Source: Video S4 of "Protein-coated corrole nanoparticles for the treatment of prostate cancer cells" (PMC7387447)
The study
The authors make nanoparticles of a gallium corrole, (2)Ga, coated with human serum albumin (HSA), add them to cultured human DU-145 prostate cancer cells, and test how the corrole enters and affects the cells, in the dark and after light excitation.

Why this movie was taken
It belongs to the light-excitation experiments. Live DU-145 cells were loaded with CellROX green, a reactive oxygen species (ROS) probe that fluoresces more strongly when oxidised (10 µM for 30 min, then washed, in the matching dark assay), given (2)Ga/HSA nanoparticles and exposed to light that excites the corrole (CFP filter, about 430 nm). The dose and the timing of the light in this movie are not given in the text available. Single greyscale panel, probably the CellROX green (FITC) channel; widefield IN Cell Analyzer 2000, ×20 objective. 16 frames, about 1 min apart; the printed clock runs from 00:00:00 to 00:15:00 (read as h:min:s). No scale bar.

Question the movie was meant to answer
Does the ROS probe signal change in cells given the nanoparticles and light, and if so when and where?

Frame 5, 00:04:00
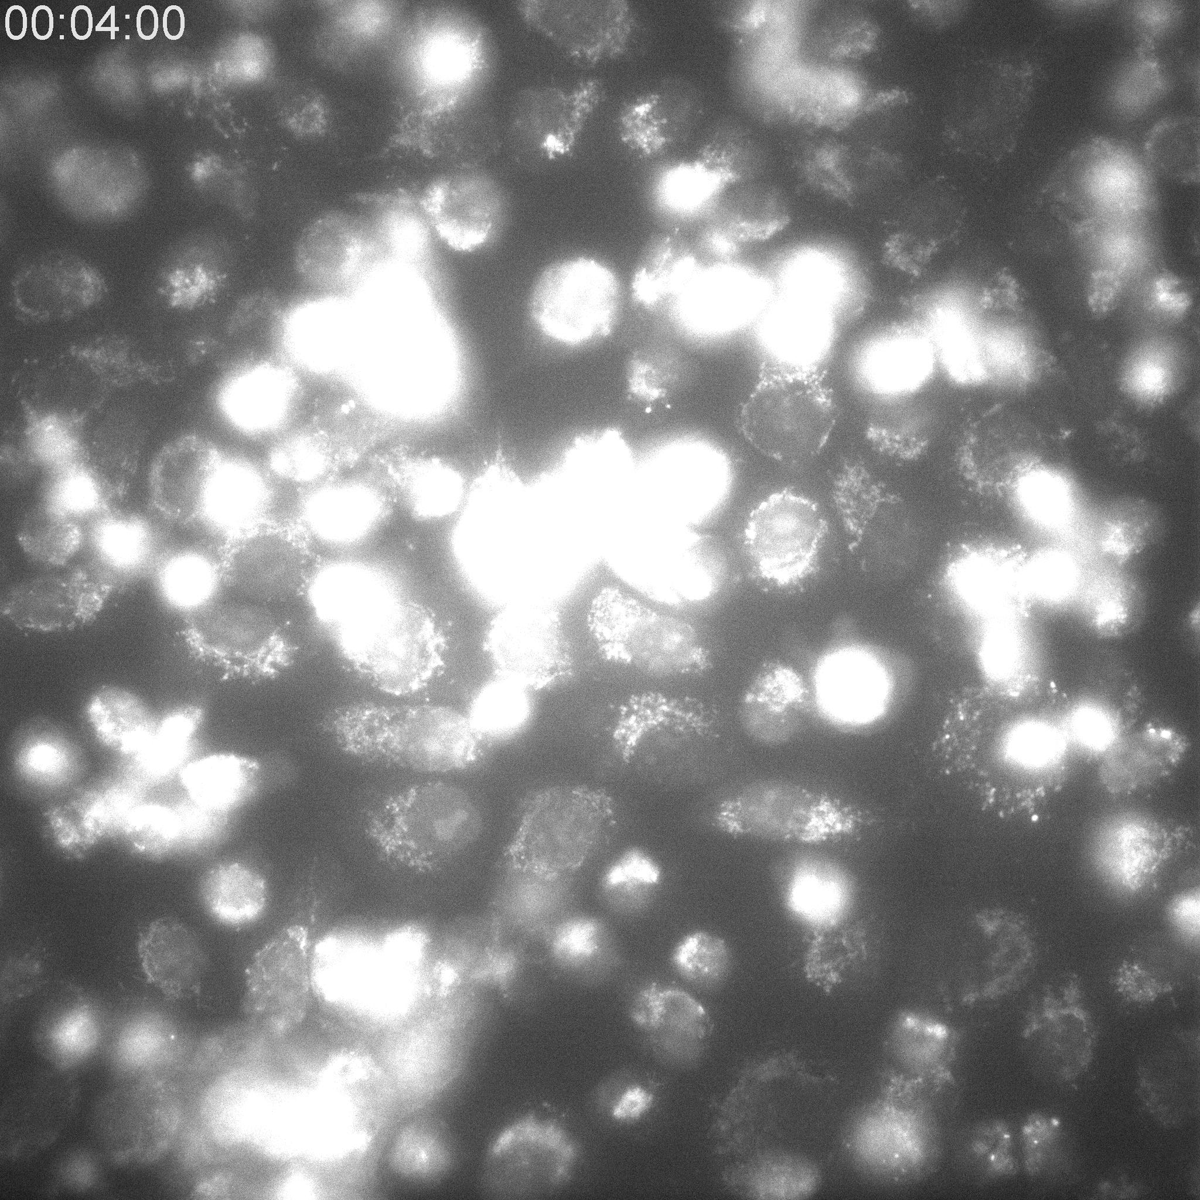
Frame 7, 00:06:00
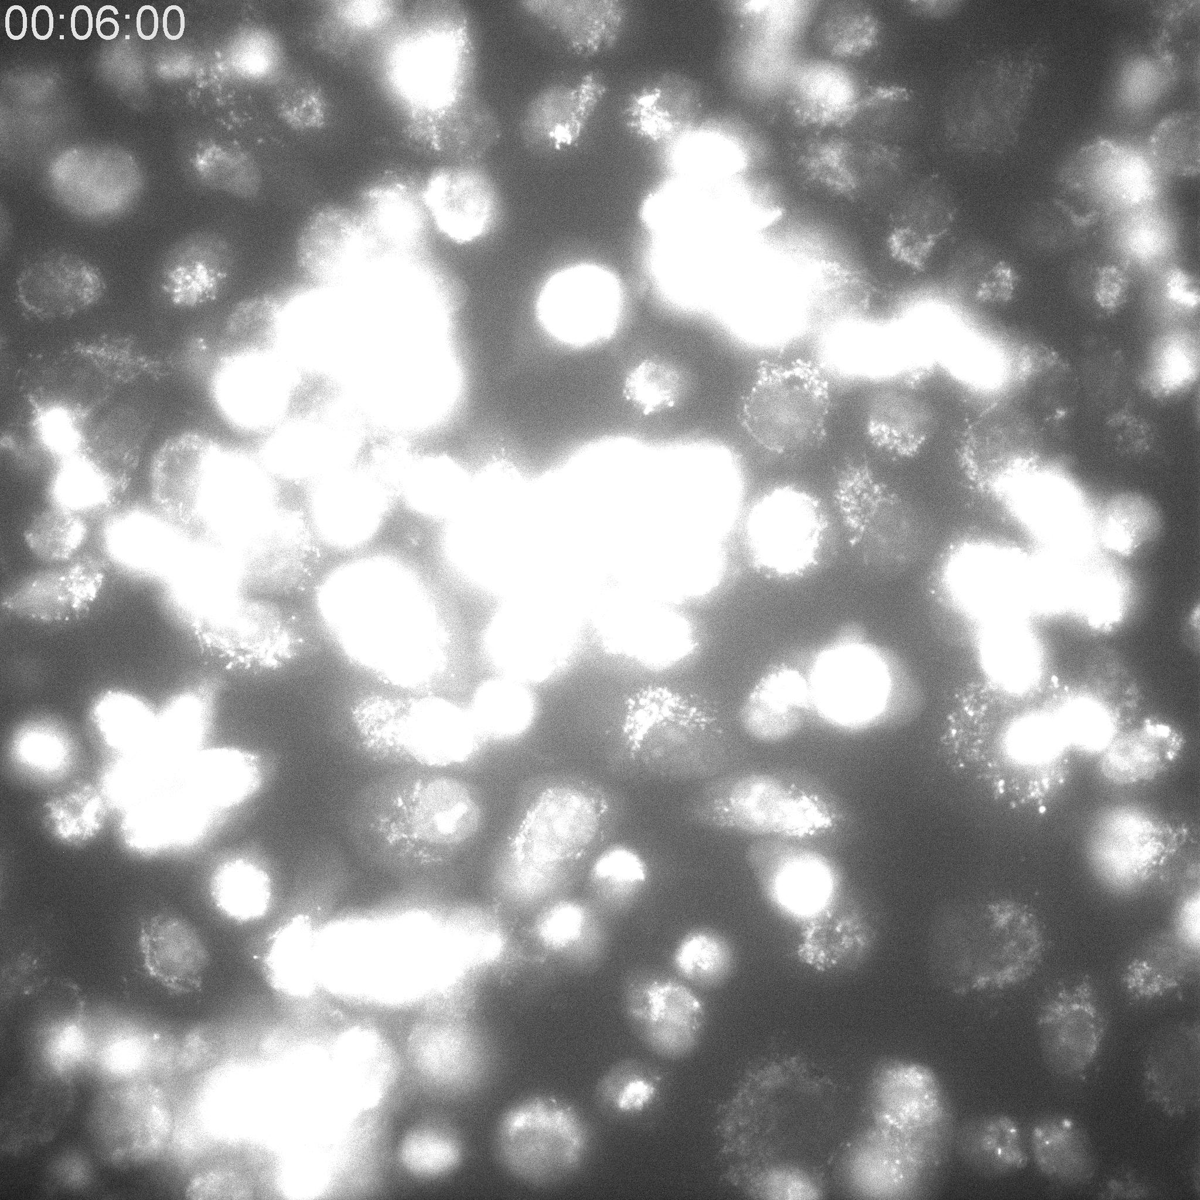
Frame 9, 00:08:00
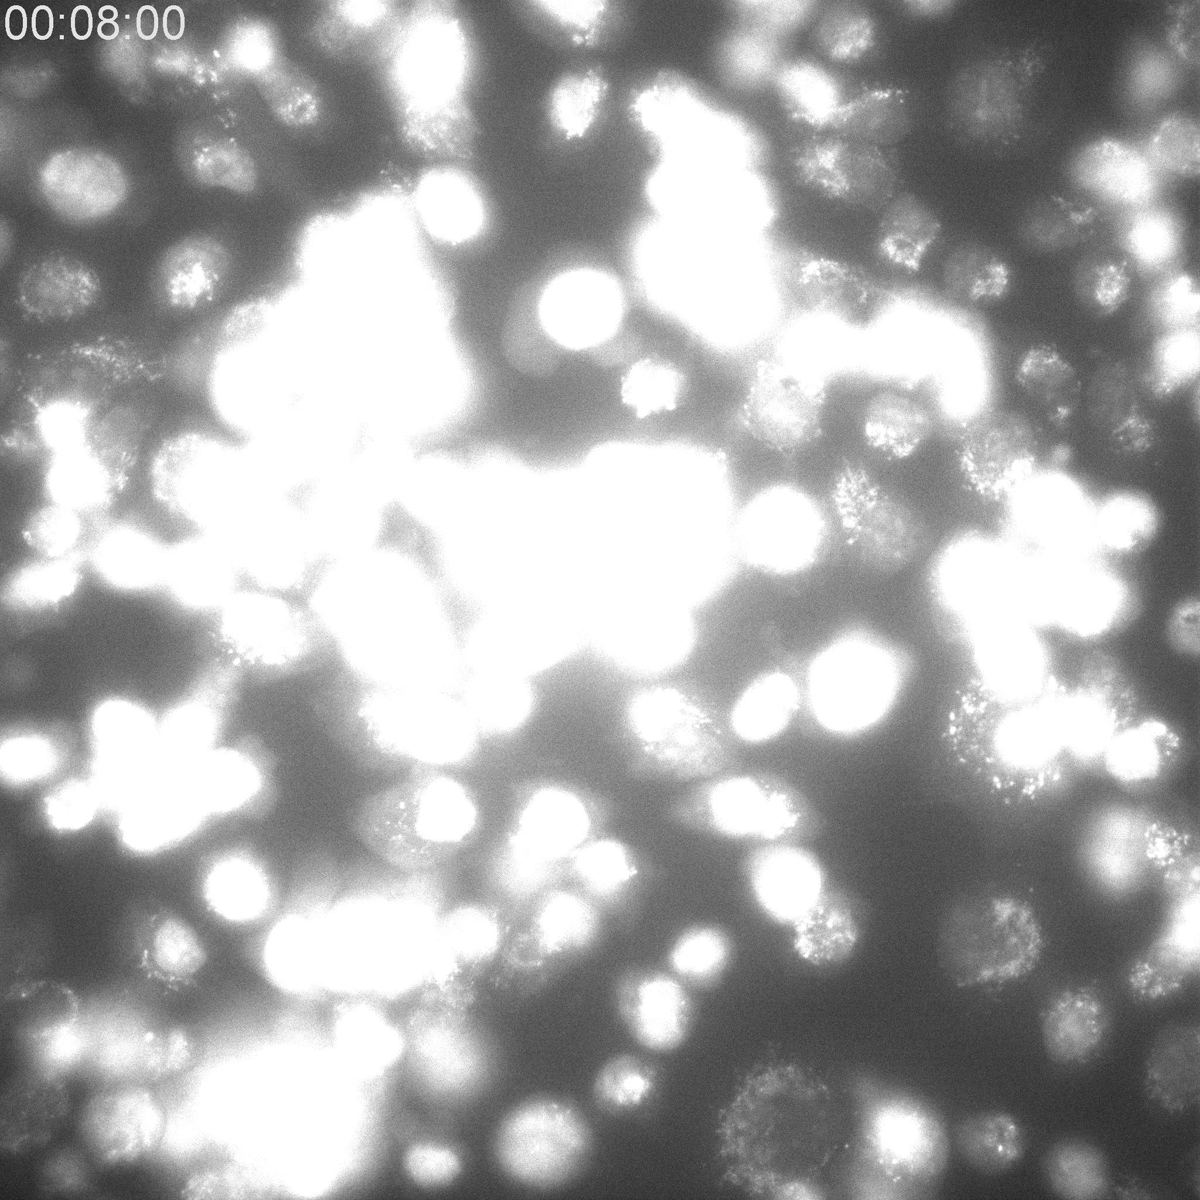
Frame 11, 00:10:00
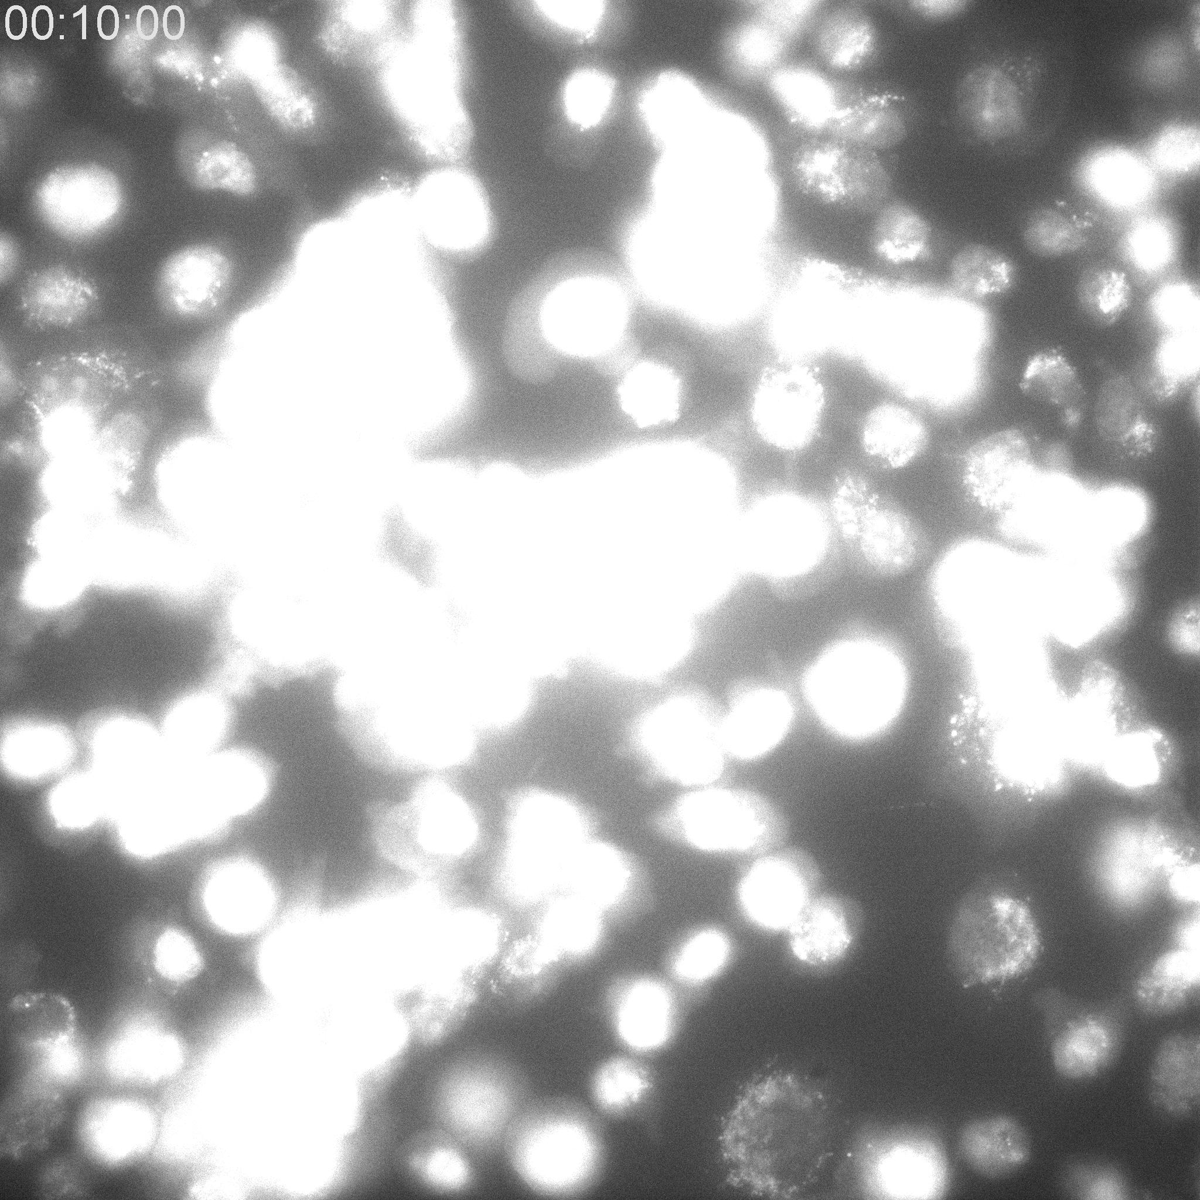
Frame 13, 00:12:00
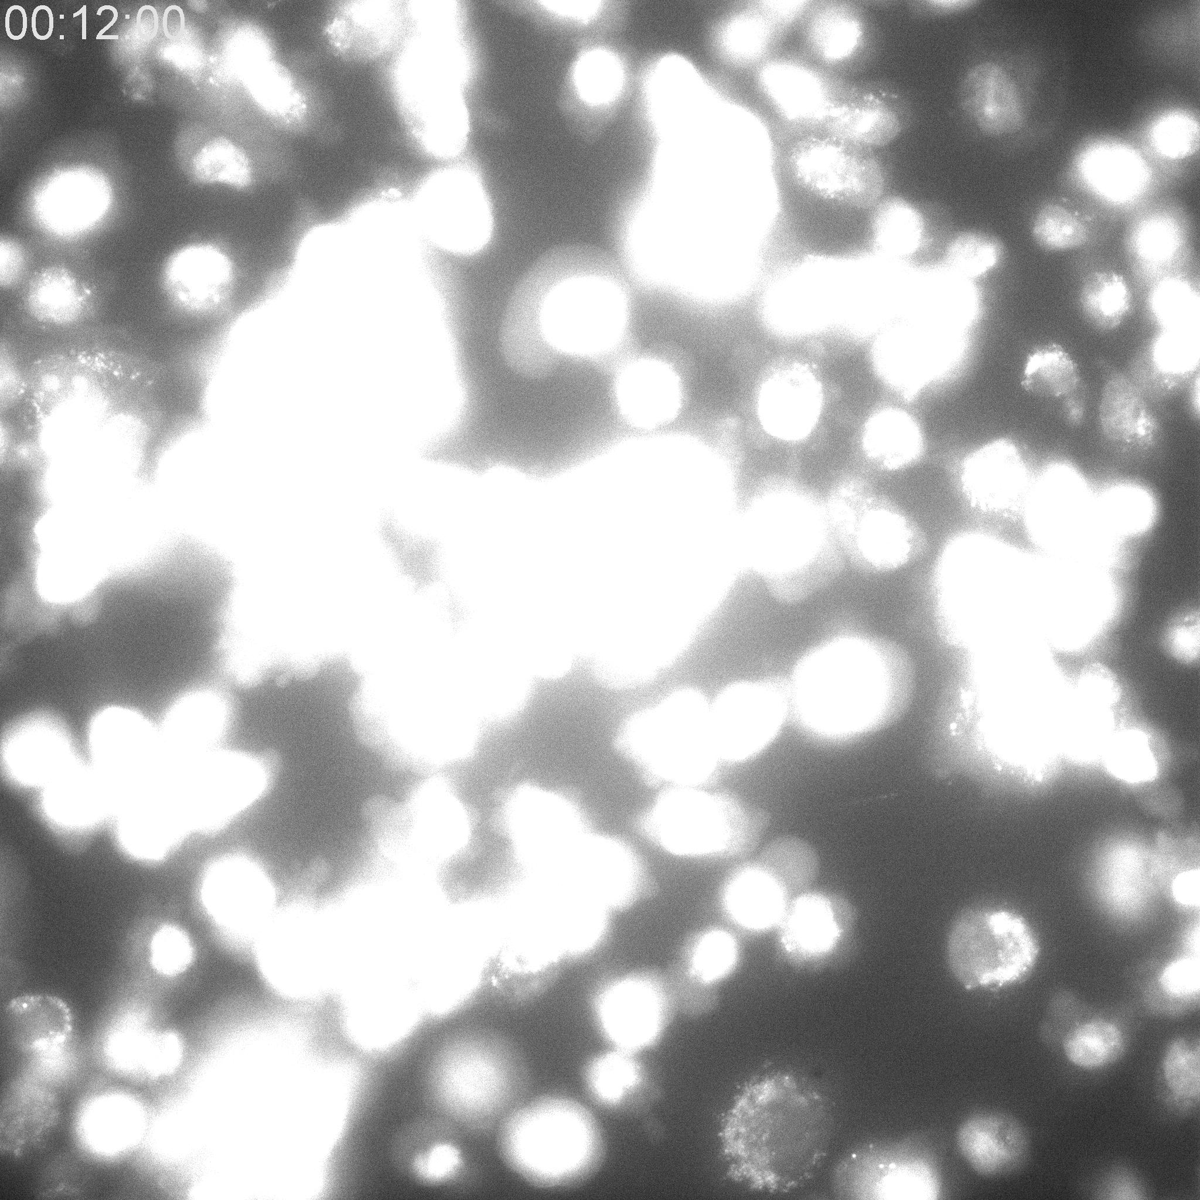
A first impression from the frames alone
Blebs switch from retracting and moving to ballooning and lasting. Seen: from 00:03 the large round cell makes lobes that vanish and reopen elsewhere within a minute or two, and it is nearly round at 00:10. From 00:12 to 00:13 one side balloons and stays while the bright body becomes oval and shifts. Other cells go directly to lasting lobes from 00:07. Established: bleb retraction needs a rebuilt contractile cortex, and lasting blebs with swelling occur when ATP fails. Inference: the switch may mark the minute when the cortex or ATP supply fails, giving a label-free clock of injury.

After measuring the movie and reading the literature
Light-injured cancer cells end with large lasting blebs
Eight prostate cancer cells followed by eye after nanoparticles and light carried large rounded surface bulges at the end of a 15-minute movie, as expected of cells dying by swelling, but only one measured cell looked as if it switched from moving to lasting bulges, and even that case has evidence against it.

The tests that would settle the claim cannot be run here: nothing in the movie reports ATP, actin cortex or membrane integrity, and frames are a minute apart. So the proposed clock of cortex or ATP failure is untested, and two measurements speak against it.

Cells hurt by a light-activated drug often throw out membrane blebs. Healthy or mildly stressed cells pull them back by rebuilding cortex; cells dying by swelling often do not. The first reader proposed that this movie catches one cell passing between the two states.

The lobes are real. In large cell A they have sharp outer edges and move independently of the bright body, unlike glare. They lie right at 3-4 min, at the bottom at 5 min and right at 6 min; the cell is nearly round at 10 min; a new right lobe reaches 77-81 pixels at 12 min and about 100 at 13-15 min while the body shifts left. In cell B one lobe stays from 7 to 15 min. Of eight cells picked because they had lobes, all eight carry one at 15 min. Only A is a measured moving-then-lasting case; two others are possible by eye.

Against it: A also carried a right-side bulge at about 6-9 min that then vanished, about as long as its final lobe was watched. B lost a lobe at 5-6 min and another after 7 min while keeping its left one, so it did not go directly to lasting lobes, and persistence there belongs to a lobe, not to the whole cell. Blebs elsewhere form in 7-8 s, so one-minute frames cannot follow each. Saturation reaches 31%, hiding dim lobes and favouring late ones.

The HSA-plus-light control develops no comparable lobes. The dark ROS movie is mainly nuclear and a poor test. Both calcium movies show blebs, one in the dark, so light is not required for blebbing. The uptake movie shows no clear switch. The switch repeats in 0 of 5 movies.

The best explanation, at about 65%, is oncotic blebbing of injured cells. The paper reports blebbing within minutes and mainly necrotic death. Fig S5 shows the same lobes but plots only probe brightness; light was given at every time point, so timing may follow dose. The nearest paper opened reports blebbing at about 10 min, and swelling with rupture under stronger light, after another photodynamic treatment; a review supplies the oncosis mechanism. What remains new is one doubtful cell.

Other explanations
(1) Sampling: blebs form in 7-8 s in embryonic stem cells, so 1-min frames cannot follow one bleb; 'vanish and reopen' may be different blebs or rotation, and a 'lasting' one a short run. As the full account of A's switch about 25%, favoured by A's 6-9 min bulge; does not explain B's nine-frame left lobe. (2) Detection change: brightening dye and saturation 0.1% to 31% hide early lobes and reveal late ones. About 10% as full account; likely contributes; does not explain A's edge moving out to about 100 px. (3) Glare or defocus halo: under 3%; rims are sharp, one-sided and move independently of the core. (4) Overlapping neighbour: possible for the small crowded cells, under 5% for A's right side. (5) Calcium or direct membrane damage detaching the cortex without ATP loss: equally compatible with the best explanation; MOESM14 shows blebbing in the dark, so light is not required. (6) Cumulative light dose: S5 legend says excitation at every time point, so timing may follow dose; compatible with the best explanation.

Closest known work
Nearest opened: PMC9655257, photodynamic treatment with other sensitisers and cells: blebbing in about 10 min at lower light, swelling then rupture at high light. Same treatment class and timescale. PMC3513597 (opened), review of oncosis: attachment failure plus osmotic pressure expands blebs; same process, different cause. What is left as new: only the possible moving-to-lasting switch inside one cell, 1 of 8 measured and doubtful. PMC6414319 (opened): dynamic and apoptotic blebs, formation 7-8 s; not photodynamic. PMC4284736 (opened): photodynamic necrosis, no match for bleb/swell. PMC4632591, PMC7817837: abstracts only. Barros 2003 on necrotic blebs: seen only as a citation, not opened.

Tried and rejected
Moderate-threshold segmentation merged A and B with neighbours, so its areas and eccentricities were discarded; a 245 threshold with watershed and hand centres is better but imperfect where cells touch. Drift checked; glare and defocus checked in polar views. High-gain views of the dark and control movies saturated and have little power for faint lobes. No unselected population count: crowded cells saturate. Searches for a direct precedent of the switch found none in open titles and abstracts, a limited test.

